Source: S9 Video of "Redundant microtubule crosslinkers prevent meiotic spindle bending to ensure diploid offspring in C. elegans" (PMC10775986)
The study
The authors film meiotic embryos inside the uterus of living, anaesthetised C. elegans hermaphrodites. They remove microtubule-associated proteins singly or in combination and test how this affects spindle shape and chromosome separation.

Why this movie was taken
It shows a worm carrying zyg-8(or484), a fast-acting temperature-sensitive allele of ZYG-8, a doublecortin-family microtubule-binding protein with a kinase domain. The caption gives 25°C, the restrictive temperature; the methods say worms were kept at 25°C for 1.5 hours, then filmed at about 22°C. GFP::Tubulin (green) labels spindle microtubules and mCherry::H2B (red) labels chromosomes. Single panel, single focal plane, spinning disk confocal, 100x objective. Image pairs were taken every 5 s, so 72 frames would be about 6 min if none were dropped. No clock or scale bar is visible; pixel size was 65 or 46 nm depending on the camera. Whether this is meiosis I or II is not stated.

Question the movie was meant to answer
With ZYG-8 function reduced, how do spindle shape and the distance between separating chromosomes change over time?

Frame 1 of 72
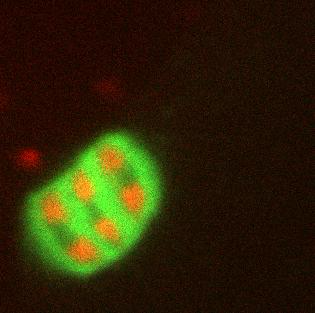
The C. elegans oocyte divides its chromosomes on a meiotic spindle built without centrosomes. Microtubules are gathered into an array whose lanes run alongside the chromosomes. In normal meiosis, this spindle shortens and turns perpendicular to the cortex before anaphase. Chromosomes first separate within the shortened spindle, then move farther apart as it elongates, and one set goes into a polar body. ZYG-8 binds microtubules and could influence their stability, bundling or sliding, so the experiment asks whether a spindle with reduced ZYG-8 activity can still keep its shape and drive the sets apart.

The spindle appears to be in early anaphase already. In this plane H2B marks six chromatin masses, arranged as two parallel rows of three, which I read as three separating partner pairs. A tubulin-poor gap lies between the members of each pair, while dense tubulin lanes run between neighbouring pairs, as expected for laterally associated microtubules. The array is still broad and compact, wider along the rows than along the inferred separation axis, and no long interchromosomal midzone has formed. A tilted prometaphase or metaphase spindle is less likely but possible.

Faint chromatin bodies outside the spindle may be polar-body DNA, which would suggest meiosis II, or out-of-focus neighbouring nuclei; the frame cannot settle this.

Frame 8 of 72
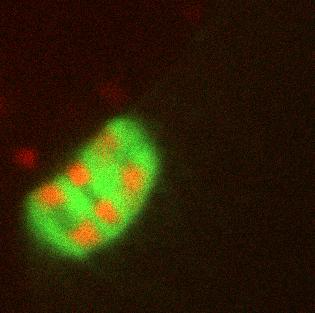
The spindle is shortening fast while the chromosome sets stay the same distance apart: over about 35 s it loses roughly a quarter of its pole-to-pole length. The three H2B pairs keep their spacing to within a few percent, so the loss comes from the tubulin caps beyond them. The cap facing the nearby chromatin body shrinks by about two thirds and the opposite cap by about a fifth, so chromosomes now sit closer to the poles. In wild-type meiosis, early anaphase likewise brings chromosomes and poles together as the spindle shortens; here that approach comes from loss or inward movement of polar microtubules, not from midzone growth. Lanes between neighbouring pairs persist, and no elongated midzone has formed.

The whole spindle turns a few degrees, and its shortened face now lies against a faint cytoplasmic boundary, probably the cortex. If so, the outside chromatin is polar-body DNA or neighbouring nuclei. The endmost chromosome on that side dims, probably by tilting out of focus. Such tilt could exaggerate the shortening a little, and 35 s is too brief to blame ZYG-8 loss for the static spacing.

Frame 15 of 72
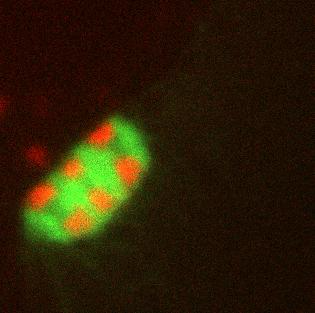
The spindle keeps shortening, and the chromosome sets now come slightly closer together instead of apart. It loses nearly another fifth of its length by about 70 s, and partner spacing falls by about 10%. Tubulin beyond the row facing the outside chromatin has almost gone, leaving those H2B masses at the spindle's edge, but a thinner cap remains beyond the other row, so only one pole has fully closed on its chromosomes. Microtubules probably disassemble or slide inward at the poles, as in wild-type anaphase A, so this step appears able to proceed with reduced ZYG-8. Dense tubulin lanes still join the rows, but no elongated midzone has formed.

The dim endmost chromosome and its partner brighten abruptly partway through as outside chromatin also changes, which indicates a focal shift and supports the earlier tilt explanation. The shortening proceeds steadily before and after that step, so it is real remodelling; only the sudden filling of the central tubulin gap may come from the new optical section.

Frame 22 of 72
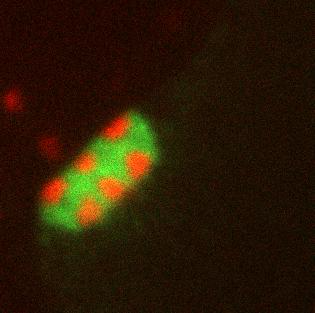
The spindle goes on losing polymer and shortening, and it brings the chromosome sets closer together. Partner spacing falls by about another 10%, to some 20% below its early value, and the spindle loses a further quarter of its length, about 105 s in; nothing yet suggests outward sliding or midzone elongation. Total spindle GFP::Tubulin drops by about a third, more in the flanking lanes than in the gaps between partners, and the remaining cap beyond the row farther from the outside chromatin thins to about half. Both rows now lie near the spindle's edges, so the poles have closed in on both sets.

H2B stays bright and the six masses remain in view, so focus loss alone is a poor explanation, and tubulin signal in the surrounding cytoplasm does not fall, so bleaching alone is too. Net microtubule disassembly is likely, as in normal anaphase shortening. The approach of the sets could be compaction of the shortening array, or spindle tilt foreshortening their spacing; the row of chromosomes nearest the outside chromatin also spreads slightly. The lack of separation fits weak outward force with reduced ZYG-8, but the sets could simply not have started their main separation.

The spindle and outside chromatin drift together, so this is mostly sample movement, not spindle migration.

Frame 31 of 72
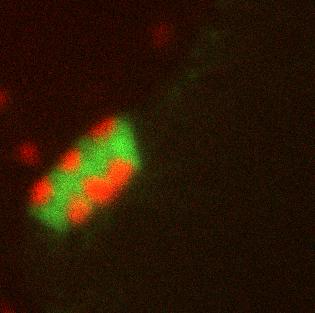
The chromosome sets may be starting to part, but only slightly: by about 150 s, partner spacing has risen roughly 5-10%, most clearly in the middle pair and the pair at the end that faced out of focus earlier. This gain is small enough that spindle tilt could contribute.

The clearer change is within the row farther from the outside chromatin. Its middle and one end mass move together and their H2B signals run into each other, squeezing out the tubulin lane between them, while the opposite row keeps its spread. The spindle becomes wedge-shaped. Chromosomes of a set probably crowd as the pole shrinks, though the broadened middle mass may include another chromosome entering the focal plane.

Tubulin now lies almost wholly between the rows and along the flanks, with one flank lane brightening, so microtubules are being retained or redistributed there, not uniformly lost. Anaphase A-like geometry is present, but no long midzone has formed; whether reduced ZYG-8 limits elongation remains open.

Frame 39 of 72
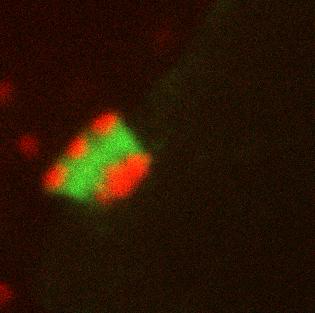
The chromosome sets are now truly separating, about 190 s in. The distance between the two H2B rows has grown by roughly a quarter in 40 s, steadily and in all three pairs, so the small gain noted earlier was probably the start of this movement rather than tilt. Both sets already sit at the ends of the tubulin array, with almost no polar microtubules beyond them, so the gain must come from a longer region between them. Tubulin fills that region as one continuous block, probably through sliding or growth of microtubules there, as in wild-type anaphase B. Reduced ZYG-8 has therefore not prevented separation from starting, though its final extent is still open.

The spindle also narrows. The row farther from the outside chromatin merges into one bar, while its partner row draws closer but keeps three distinct masses. Flanking microtubules recede as the chromosomes crowd together. The array remains wedge-shaped, but similar spacing at both ends gives no clear sign of bending.

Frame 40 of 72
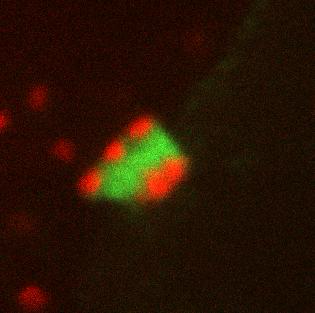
The chromosome sets hold their separation over these 5 s, about 195 s in, so the spindle's outward movement shows no measurable step here. The H2B rows, the tubulin between them, the outside chromatin and the faint boundary all jump together by almost the same amount, so the worm moved or the stage was recentred; the spindle did not migrate through the cytoplasm.

The crowded set now resolves into two touching H2B masses with a faint third at one end, probably because the focal plane changed slightly. The earlier "one bar" was therefore crowded chromosomes blurred together, not fused chromatin. Tubulin remains a continuous block between the sets, with almost none beyond them, so any push would still have to come from this central array.

The shift brings more compact H2B bodies into view. Their number and scatter fit neighbouring nuclei, perhaps sperm, better than polar bodies alone, weakening the hint of meiosis II.

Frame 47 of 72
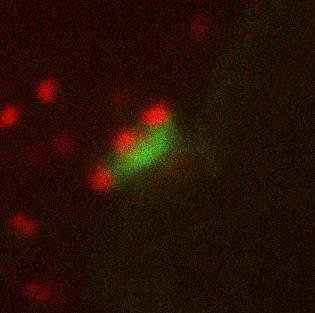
The spindle is probably swinging out of the focal plane, so its outward movement can no longer be followed reliably, about 230 s in. The crowded chromosome set fades gradually to a faint H2B smear while its partner set stays bright. Outside nuclei look much the same during most of this fade, which points to tilt of the spindle, or that set moving in depth, more than to a whole-sample focus change. Only the last step also reshuffles the outside nuclei, so the sudden drop in tubulin there probably reflects refocusing, and need not mean microtubule disassembly.

While the fading set is still visible, spacing shows no clear gain. Tilt would foreshorten it, so this is weak evidence that separation has stalled with reduced ZYG-8. Tubulin still abuts the inner face of the visible set, whose three masses spread about 10% farther apart, so this set is not crowding as its partner did.

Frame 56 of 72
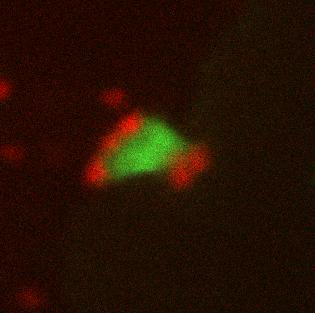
The spindle is elongating again, so separation has not stopped with reduced ZYG-8. Refocusing restores the crowded set and a dense tubulin block, which confirms that their loss was optical. At that moment the H2B sets are hardly farther apart than at about 195 s, so separation either paused for some 40 s or was hidden by tilt. Over the next 40 s their centres then move about 40% farther apart, in steady steps that become smaller toward the end, though the fading crowded set makes the exact size uncertain.

Tubulin fills the widening space, with little beyond either set, which fits anaphase B-like pushing by midzone sliding or growth. Relative to the embryo's edge, the crowded set moves inward and does most of the moving, while its partner shifts slightly outward. The cell edge now notches inward along one flank of the spindle and the partner set sits level with, or just outside, the cell outline, as expected when a polar body starts to bud.

The midzone remains short and wedge-shaped. One flank bows outward, the other is slightly concave, and the sets are not parallel. This hints at bending, perhaps from uneven force or weak bundling, but tilt could mimic it.

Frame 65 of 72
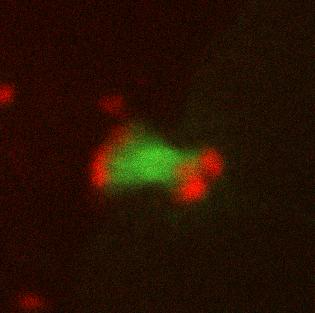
The spindle pushes the chromosome sets apart further and lifts one of them out in a bud. By about 320 s their centres lie some 20% farther apart; about a third of that comes in one step with a refocusing, when the crowded set brightens and the end of its partner set nearest the outside chromatin dims, but the gain continues before and after it. Tubulin still fills the space between the sets with almost none beyond them, as expected if midzone sliding or growth drives this anaphase B-like movement. The cell edge now falls back on both flanks, so the cortical set and part of the midzone protrude beyond the embryo's outline. This is probably a forming polar body with the midzone running through its neck.

The crowded set does not stay compact. Three H2B masses now resolve in a triangle, and tubulin reaches past its innermost mass along one flank. These chromosomes may sit at different depths or be pushed unevenly by separate microtubule bundles, but the changing focal plane could also reveal the gaps.

The flank that bowed outward is now slightly concave and the sets lie closer to parallel, which weakens the earlier hint of bending. The midzone has narrowed but remains short and broad, so ZYG-8's role in final elongation is still unresolved.

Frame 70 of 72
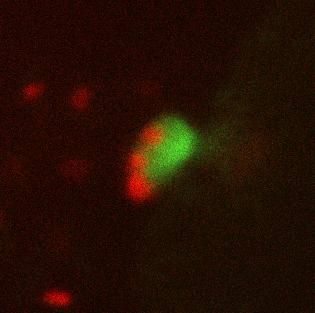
The spindle gains a little more length, begins to arch, and then tilts out of the plane, so its outward movement is hard to follow beyond about 335 s. The H2B sets move slightly apart, by under 10%, within the first 15 s. Much of the shared displacement is sample drift, because the outside nuclei travel the same way. The crowded set then dims progressively while its partner stays bright. Unequal depth explains this better than chromatin loss, and the final near-disappearance comes with a refocus that also reshuffles the outside nuclei.

Tubulin first thins next to the crowded set, leaving a dense block that fills the bud with the cortical set. That block is therefore only the visible part of the midzone, not a collapsed spindle, although real microtubule loss near the crowded set could contribute.

Before the refocus, the midzone bows to one side of the line between the sets by about 16% of their distance, with one flank concave. This fits weakened bundling or uneven force with reduced ZYG-8, but tilt, or the bud turning the outer end of the spindle, could also produce it. The cortical set still resolves as three masses.

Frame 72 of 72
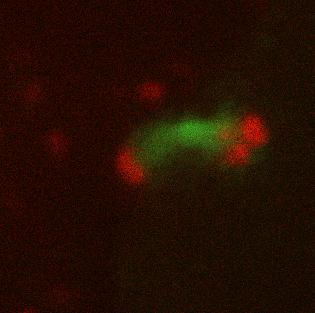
The spindle now shows a clearly bent midzone, about 355 s in, while the chromosome sets remain apart. Refocusing brings the crowded set back and reveals tubulin as a continuous, thin arc between the sets, bowed by about 16-20% of their distance. Separation does not change between the last two frames, and the gain over the preceding visible spacing, about 15%, comes with the change of plane.

The arc persists over two frames and joins both sets in one plane, so tilt alone is a poor explanation for the bend. Outward sliding or growth probably loads the midzone in compression, and it may buckle when weakly cross-linked or pushed unevenly; the protruding bud may also turn its outer end. Curvature makes the sets' straight-line distance shorter than the midzone itself. In fixed oocytes at 25°C, zyg-8(or484) spindles are more bent than wild type (PMC11398696), which fits. But a late midzone in the study's control movie also curves, by a smaller 7-12%, so this one spindle cannot prove a role for ZYG-8 in keeping it straight.

A faint inner H2B mass lies within tubulin behind two bright ones, beside a diverging tubulin spur; it may lag or lie deeper. The cortical set still protrudes in its bud, and no pinching-off is seen.

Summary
The *C. elegans* oocyte separates its chromosomes on a centrosome-free spindle, whose microtubules first run along the chromosomes' sides and later probably push the sets apart from between. At the start, three visible partner pairs lie in a broad spindle with tubulin caps beyond both rows. Over about 0-105 s (frames 1-22) the spindle loses half its length as the caps shrink, and partner spacing falls by about 20%. Separation begins weakly near 150 s and is clear by 190 s (frames 31-39). One set crowds together, while tubulin forms a continuous block between the sets with almost none beyond them. That arrangement favours sliding or growth in the central array over pulling from the poles. Spacing then holds for about 40 s, partly hidden by a tilt near 230 s, and grows again to 275 s (frame 56). From about then the cortical set protrudes from the cell outline in a bud, probably a forming polar body. By about 355 s (frame 72) the sets are joined by a thin, dimmer, arched midzone. Pinching-off of a polar body is not seen.

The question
This movie answers partly. With ZYG-8 function reduced, the spindle shortens, becomes a wedge, then elongates and bends. Centre-to-centre distance falls by about a fifth from frame 1 to 22, is about 1.4 times the frame-22 value at frame 40, twice at frame 56, and about three times at frame 72. Separation is therefore not abolished. The midzone bows from about frame 68, by 16-20% of the distance between the sets by the end. Tilt and refocusing make speeds unreliable, without a scale no micrometre distance is secure, and the movie stops before a final length is shown. In the study's control movie the sets move apart by a similar factor over a similar number of frames, and its late midzone also curves, by 7-12%. So this pair of movies shows no obvious slowing and at most a stronger bend, which one spindle of each kind cannot assign to ZYG-8 loss.

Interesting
1. The two chromosome sets behave differently. The inner set crowds by 190 s, while the cortical set stays spread until late. The control movie shows the same contrast, a compact inner bar and a looser cortical set, so this is probably normal and tied to the cortex or budding, not to ZYG-8. Moderately sure; depth could mimic it. Fast 3D imaging with a membrane marker would test this.

2. The spindle ends appear to turn with the bend. The cortical set becomes a compact bar facing along the arc's local direction at frame 72, and the separation axis rotates by roughly 70° over the movie. Compression could buckle the midzone, or the bud could swing its outer end. Sure of the bend, unsure of its cause. Laser-cutting the midzone should relax the arc if it is compressed.

3. A faint chromatin mass sits within tubulin behind the inner set, beside a tubulin spur. It could be a lagging chromosome held by a separate bundle, or simply lie deeper. Low confidence. Z-stacks with a kinetochore marker, followed through to chromosome counts, would decide.

